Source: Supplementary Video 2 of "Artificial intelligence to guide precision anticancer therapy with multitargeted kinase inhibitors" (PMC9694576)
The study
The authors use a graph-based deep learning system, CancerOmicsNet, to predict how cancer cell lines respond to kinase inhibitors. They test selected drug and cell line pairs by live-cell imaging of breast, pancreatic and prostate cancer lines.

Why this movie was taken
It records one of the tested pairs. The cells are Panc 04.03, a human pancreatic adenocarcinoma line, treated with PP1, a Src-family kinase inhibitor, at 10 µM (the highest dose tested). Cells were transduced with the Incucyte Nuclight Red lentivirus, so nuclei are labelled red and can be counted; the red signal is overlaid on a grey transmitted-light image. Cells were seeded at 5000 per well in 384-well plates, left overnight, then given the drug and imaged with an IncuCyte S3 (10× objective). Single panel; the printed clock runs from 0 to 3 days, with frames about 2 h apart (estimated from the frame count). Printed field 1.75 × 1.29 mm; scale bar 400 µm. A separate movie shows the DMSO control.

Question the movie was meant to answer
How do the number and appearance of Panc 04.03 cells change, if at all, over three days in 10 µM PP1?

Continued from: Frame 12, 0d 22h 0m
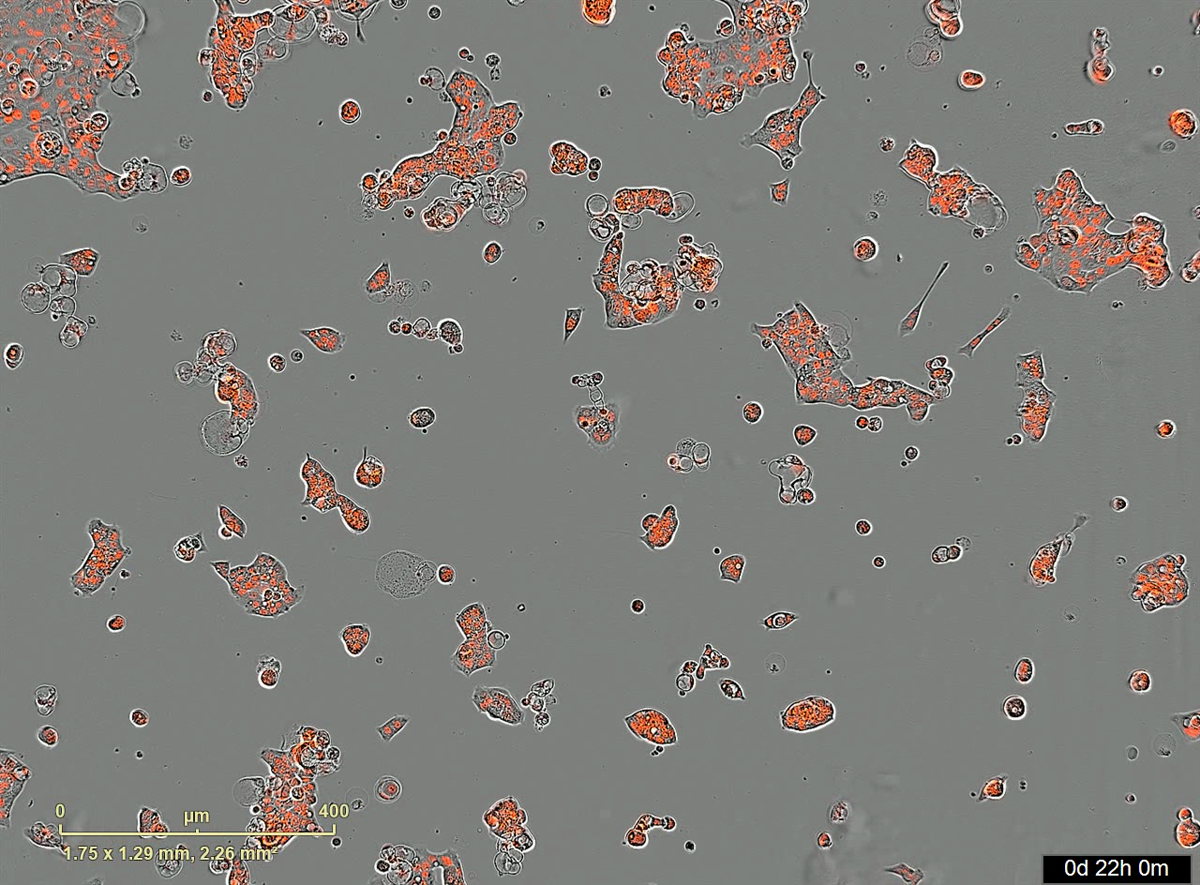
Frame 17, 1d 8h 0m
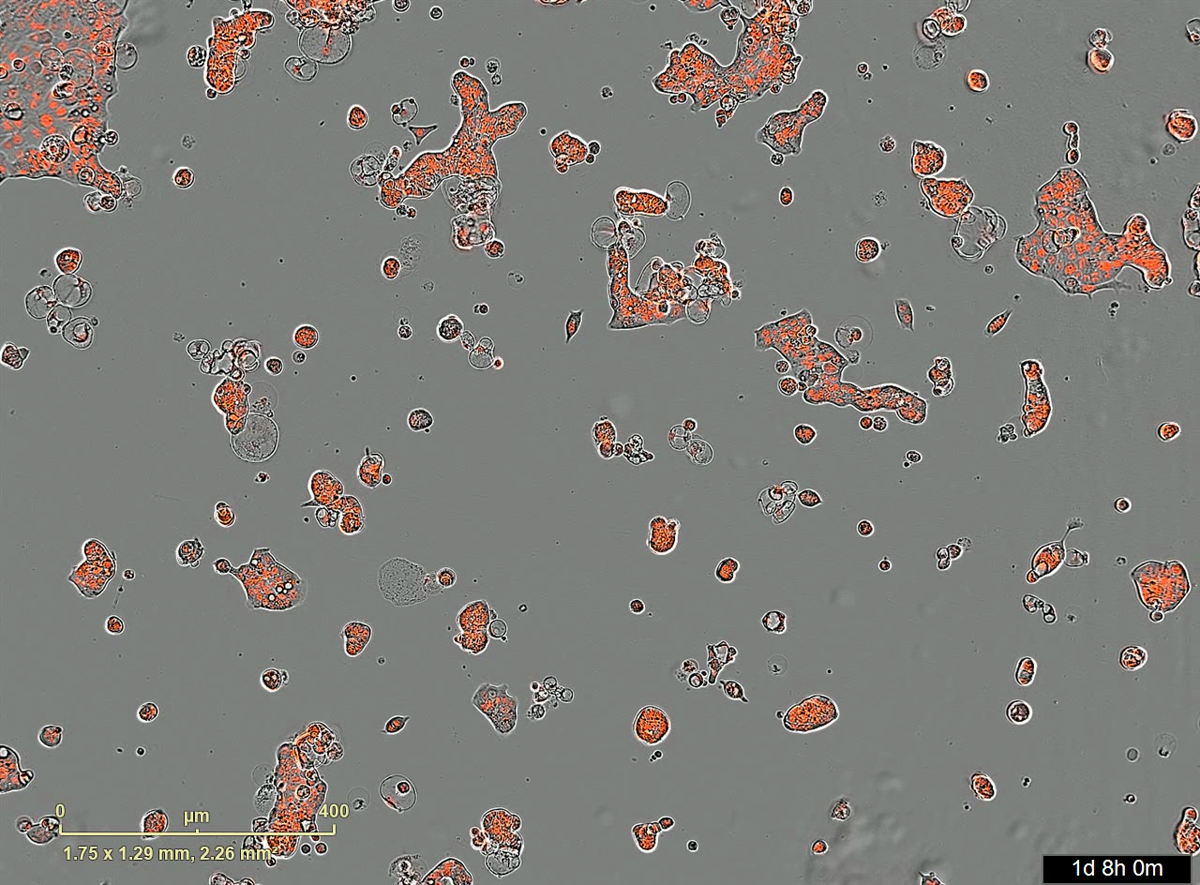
Panc 04.03 cells now shift toward contraction: processes shorten and islands compact, with little new spreading. Of the two spindles beside the large right-hand island, the binucleate one still has its long process at 1d 0h, drawn to a thread with a thick tip; by 1d 2h the process has gone and a small round fragment sits exactly where the tip was, so tension probably broke it while its foot was anchored. The cell briefly stretches again by 1d 6h and keeps both nuclei. The other spindle shortens from about 1d 4h. Both stay tapered, so neither has fully detached.

Angular islands smooth out. The two-part island below these spindles narrows into a continuous column, the lens-shaped island rounds by 1d 2h to roughly half its area at 16 h, and the central two-part island draws into rounded lobes. Weaker protrusion and adhesion under actomyosin tension would explain this. It is not this line's untreated course: in the DMSO movie, islands have broadened and merged over most of the field by 1d 8h.

The cluster at the elbow-shaped island's tip separates again, so that contact was temporary. Closer nuclear packing is not evidence of proliferation, and most labelled cells persist.

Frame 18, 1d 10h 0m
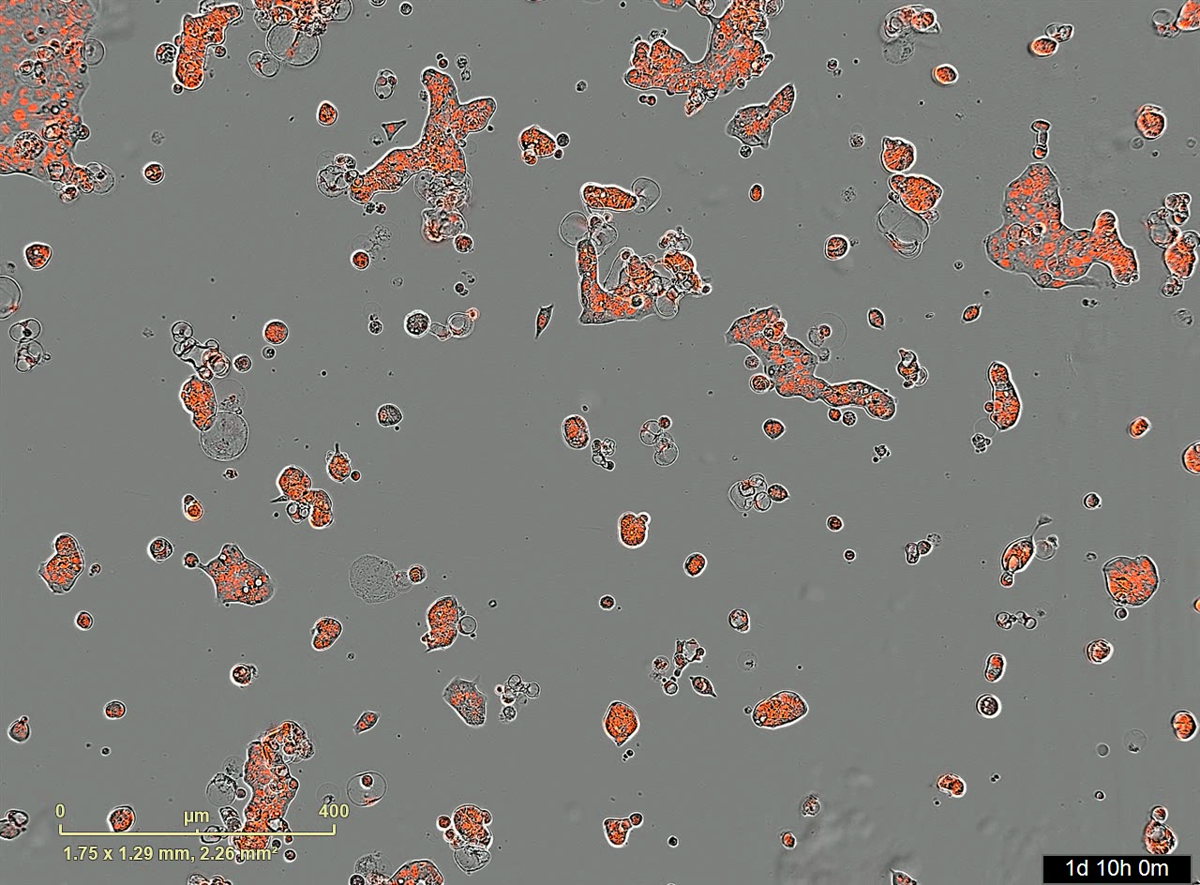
Panc 04.03 islands can still rebuild adhesive corners, so the recent compaction is not one-way. The lower-field island that had rounded now has points at opposite ends, probably where renewed protrusion and adhesion anchor its edge, and the oval island beside it becomes slightly more angular. Elsewhere contraction goes on: both former spindles beside the large right-hand island shorten into lemon-shaped cells but keep tapered ends, so some attachment remains. The large island itself stays flat and cohesive.

The swollen bodies are the most mobile material. One multi-chambered group slides under its neighbouring island and changes shape, and another group scatters away from a labelled round cell, both indicating weak anchorage. A thin, clear bubble also appears at the lower end of the compact, column-like island. It could be a large membrane blister from an injured cell, fluid-filled vacuole swelling, or a drifting body that has lodged there.

No division is resolved, and labelled islands persist without clear growth or mass death.

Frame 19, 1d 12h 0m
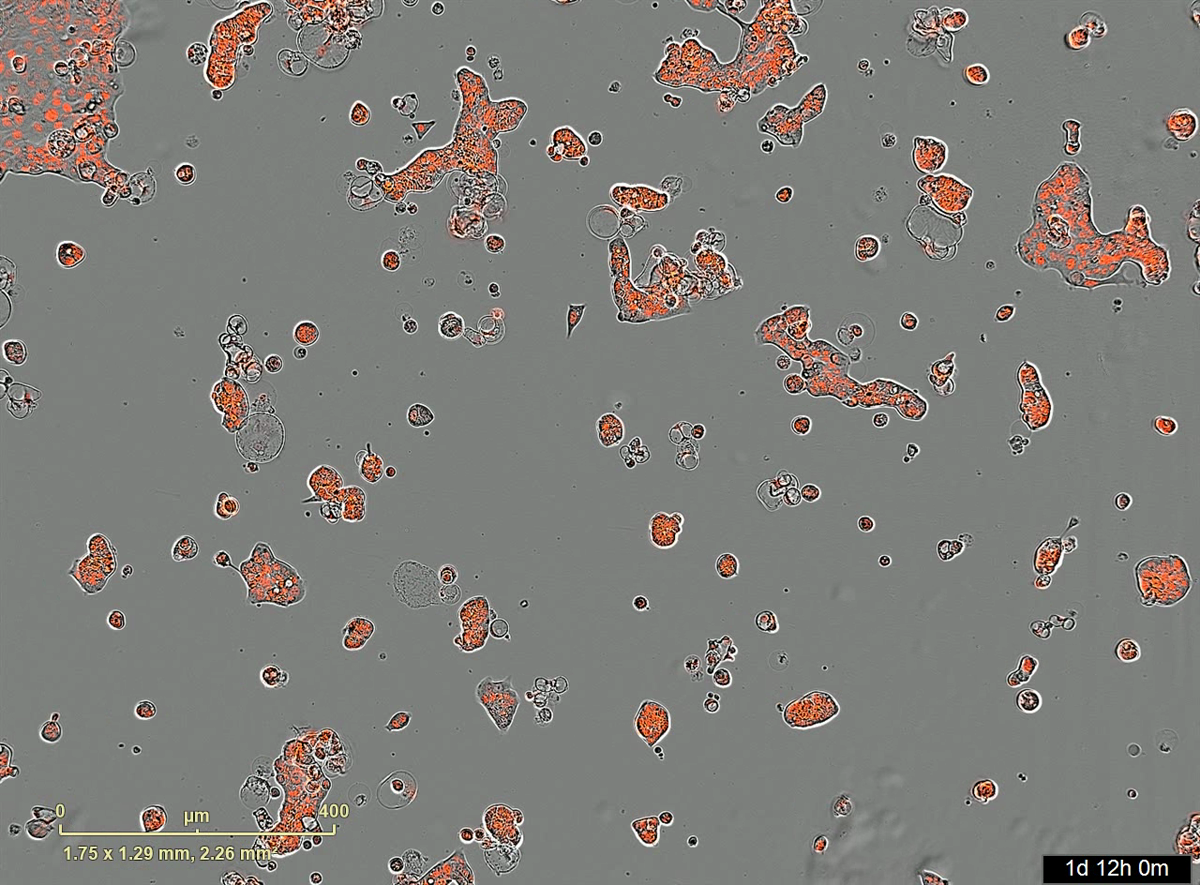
Panc 04.03 cells are still shifting between adhesion and contraction. One former spindle beside the large right-hand island is now round, so its last tapered attachments have probably released, while its partner stays slightly pointed. Another small spindle in the lower field also rounds up. Against this, a narrow cell near the elbow-shaped island broadens into a triangle, so some cells can still spread. In the large island, the thin sheet below its concave bay reaches the neighbouring lobe's foot. Protrusion is probably bridging the gap, although the nearby lower border curves inward, as tension between anchored points would predict.

Several clear, swollen bodies shrink: those beside the rod-shaped island and the long-footed cell become small and wrinkled or granular. Membrane rupture or fluid loss would explain this, and fits injured cells or blisters more than healthy vacuoles. The bubble on the column-like island persists, making brief passing contact less likely. No clear division or mass loss of labelled cells appears; cells entering with the field shift are not growth.

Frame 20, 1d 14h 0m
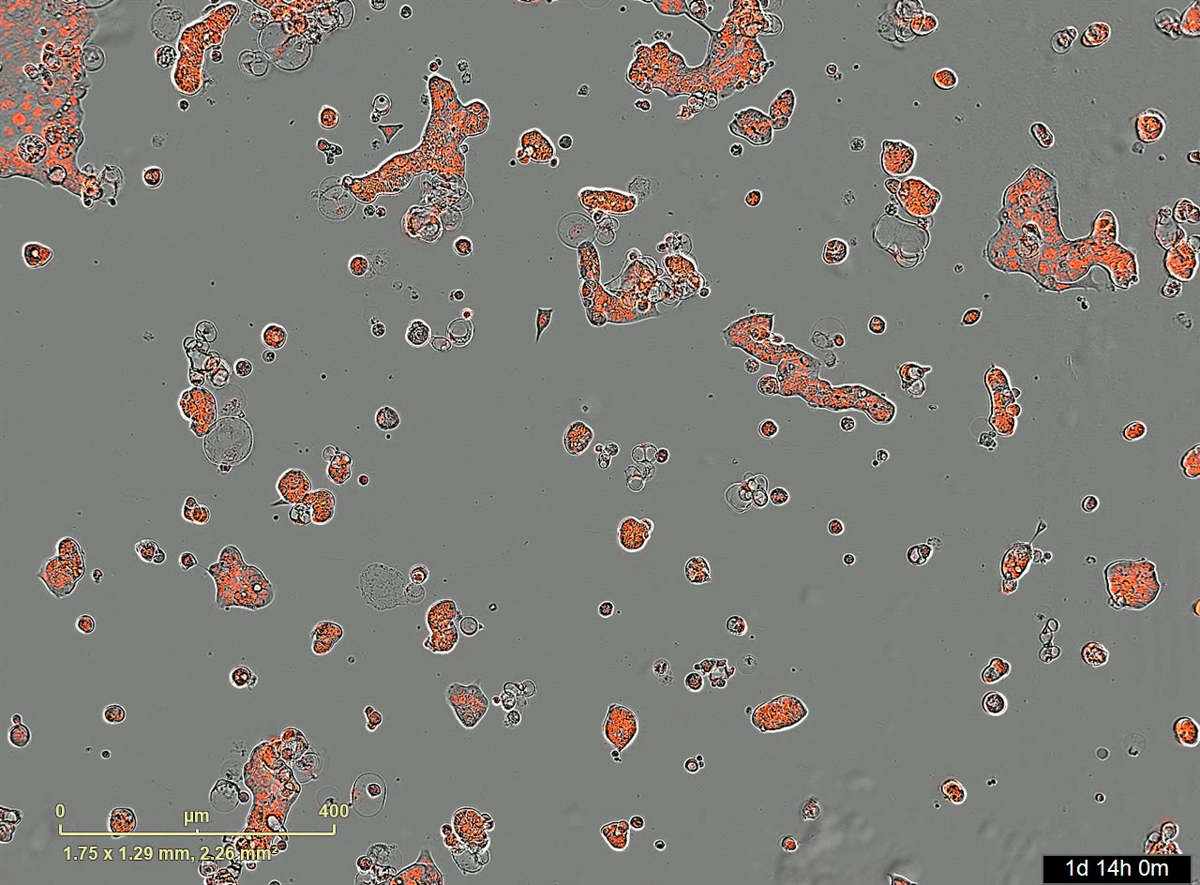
Contraction still outweighs spreading in most Panc 04.03 islands under PP1. The column-like island narrows at its waist, and two small rounded bodies now bulge from its flank. Cells squeezed outward or losing junctions, large blebs, or newly attached neighbours could each explain this; no division is seen. The bubble at its lower end persists. The two-part island beside the curved, arch-like island pinches into rounded lobes, and a small dumbbell-shaped body shortens to an oval. An angular lower-field island also loses its thread to a small round body, which stays in place, so the link probably broke or withdrew without pulling it in.

Adhesion has not failed everywhere. The elbow-shaped island flattens at its upper end and gains a sharp corner, and the large island keeps its thin sheet across the concave bay, so that bridge is lasting.

A small oval lower-field cell gives way to a cluster of rounded bodies, which could be division or fragmentation. Most labelled cells persist without clear growth.

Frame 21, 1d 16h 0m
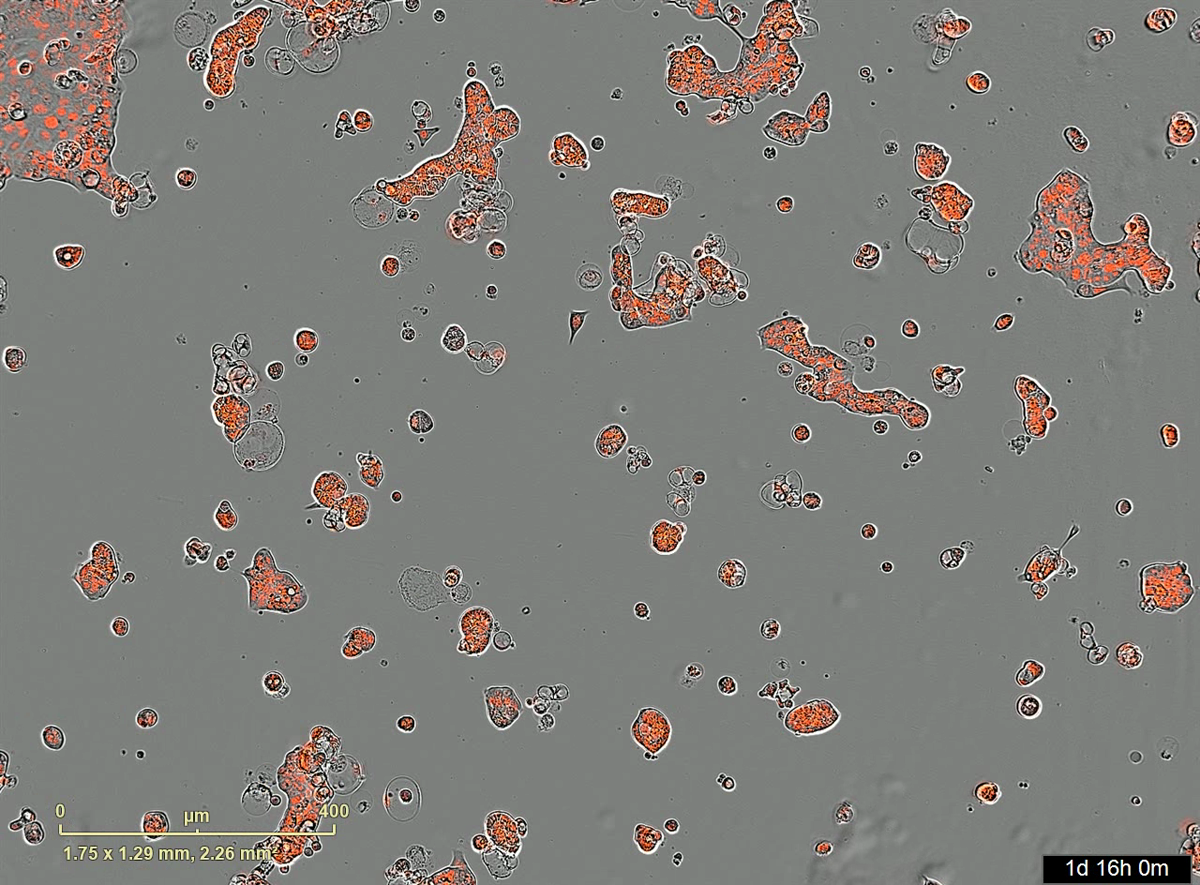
Panc 04.03 cells still rebuild adhesive edges under PP1 while other islands contract. The column-like island reverses its waist-narrowing: its flank flattens into a corner, and one of the two bulging bodies blends into its outline while the other stays perched. That fits a cell re-spreading or rejoining the island better than simple loss of cells. Two small compact cells left of centre also become pointed, and the labelled cell with the long-footed process broadens and gains a new spike on the opposite side, probably as fresh adhesions anchor its edge.

Contraction continues in the lower field, where a triangular island rounds off and the lemon-shaped one loses much of its taper. The large island keeps its bridge across the concave bay, but the link thins to a stretched, curved strand, so tension is probably loading it.

A clear, swollen body at the curved island's upper tip shrinks and detaches, and another in the lower field crumples, suggesting rupture or fluid loss. Labelled cells persist without resolved divisions or mass death.

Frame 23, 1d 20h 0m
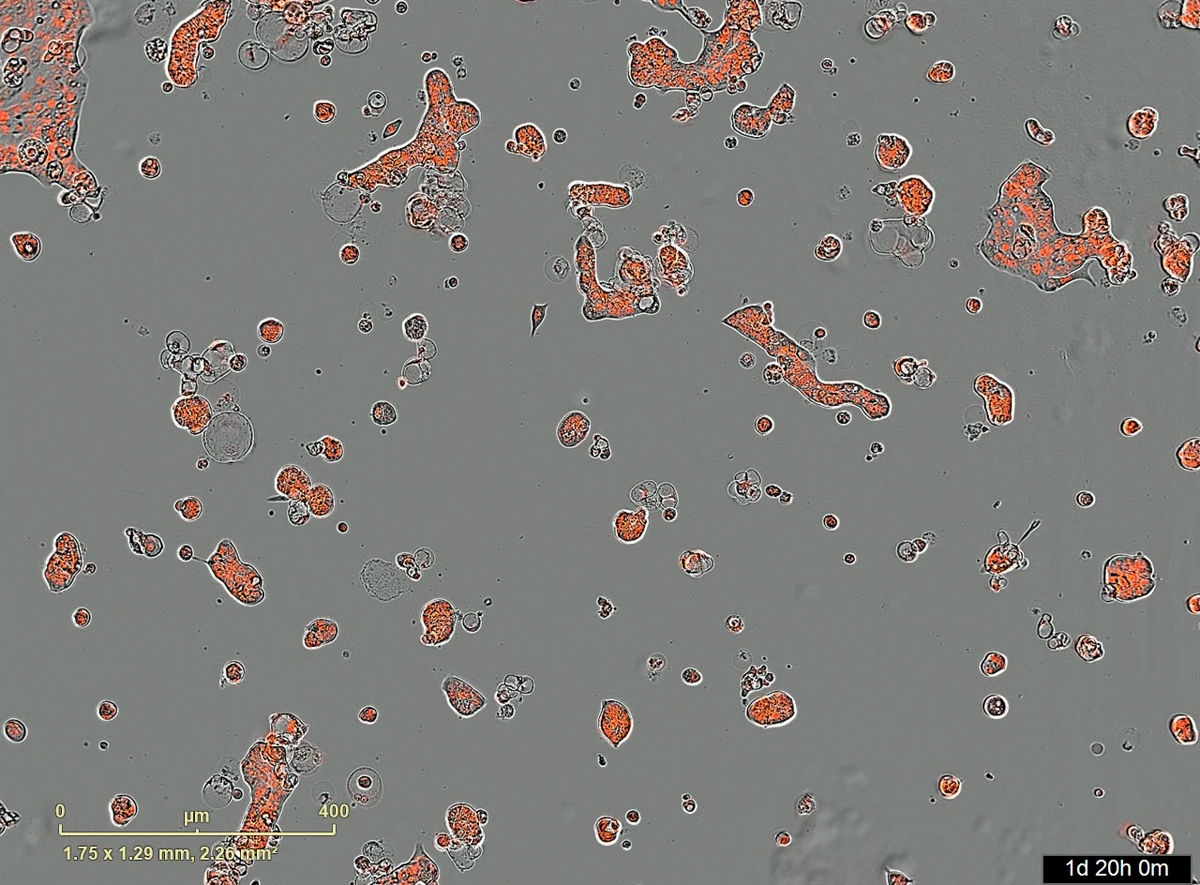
Contraction regains the upper hand in Panc 04.03 cells, but adhesion has not failed. The two small cells left of centre that had just become pointed lose their corners, the triangular lower-field island draws into a narrower, compact body, and the square island near the field's edge rounds up. In the large right-hand island, cells of the outer lobe round and bulge while the broad main sheet stays flat; adhesions and junctions there probably yield first under actomyosin tension. Its strand across the bay looks thin and its continuity is uncertain.

Some tissue still anchors. The elbow-shaped island keeps its continuous form and sharpens its upper corner, and a squarish lower-field island tapers to a point. The last body perched on the column-like island blends into it by 1d 18h, further supporting re-spreading or rejoining.

The long-footed cell compacts and gains a clear, looped bulge beside its persistent foot, possibly a bleb or membrane injury. No division is resolved, and most labelled cells persist.

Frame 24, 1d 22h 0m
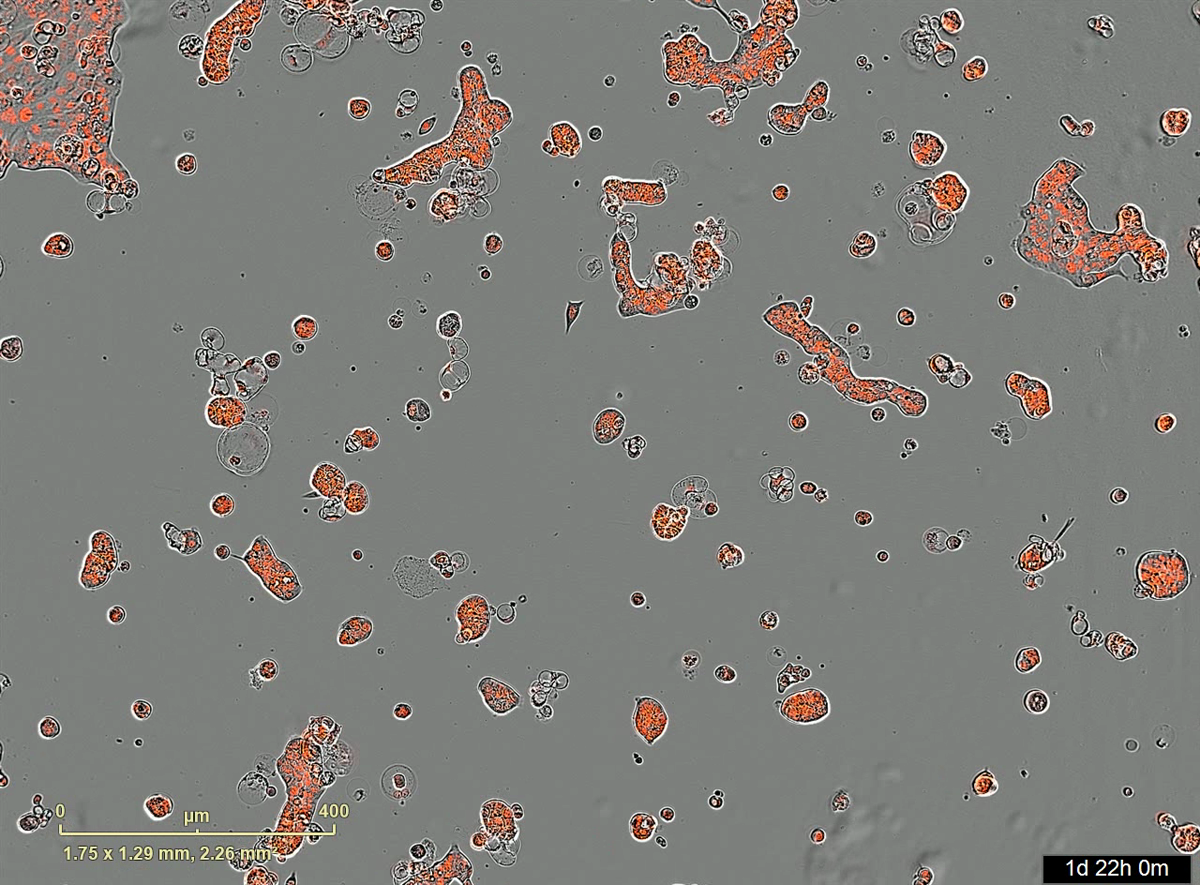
Panc 04.03 islands are still losing adhesive corners under PP1, so contraction keeps the advantage. The square island near the field's edge finishes rounding, the tapered lower-field island becomes oval, and the elbow-shaped island blunts the corner it had just sharpened while a small rounded body stands off its upper end. Fragile adhesions yielding to actomyosin tension would explain these changes. The lemon-shaped island broadens and becomes more angular, so re-spreading continues locally. Another lower-field island is again visibly tethered to its small round neighbour, so the link lost earlier was not gone for good.

The large right-hand island keeps its flat sheet, although its outer lobe stays rounded and the strand across its bay is still not clearly continuous.

Swollen material remains weakly anchored: the large clear body left of centre shifts relative to its neighbouring island, and the group beside the pentagonal island rearranges into a rounder envelope with small bodies within or over it. No division is resolved, and most labelled cells persist.

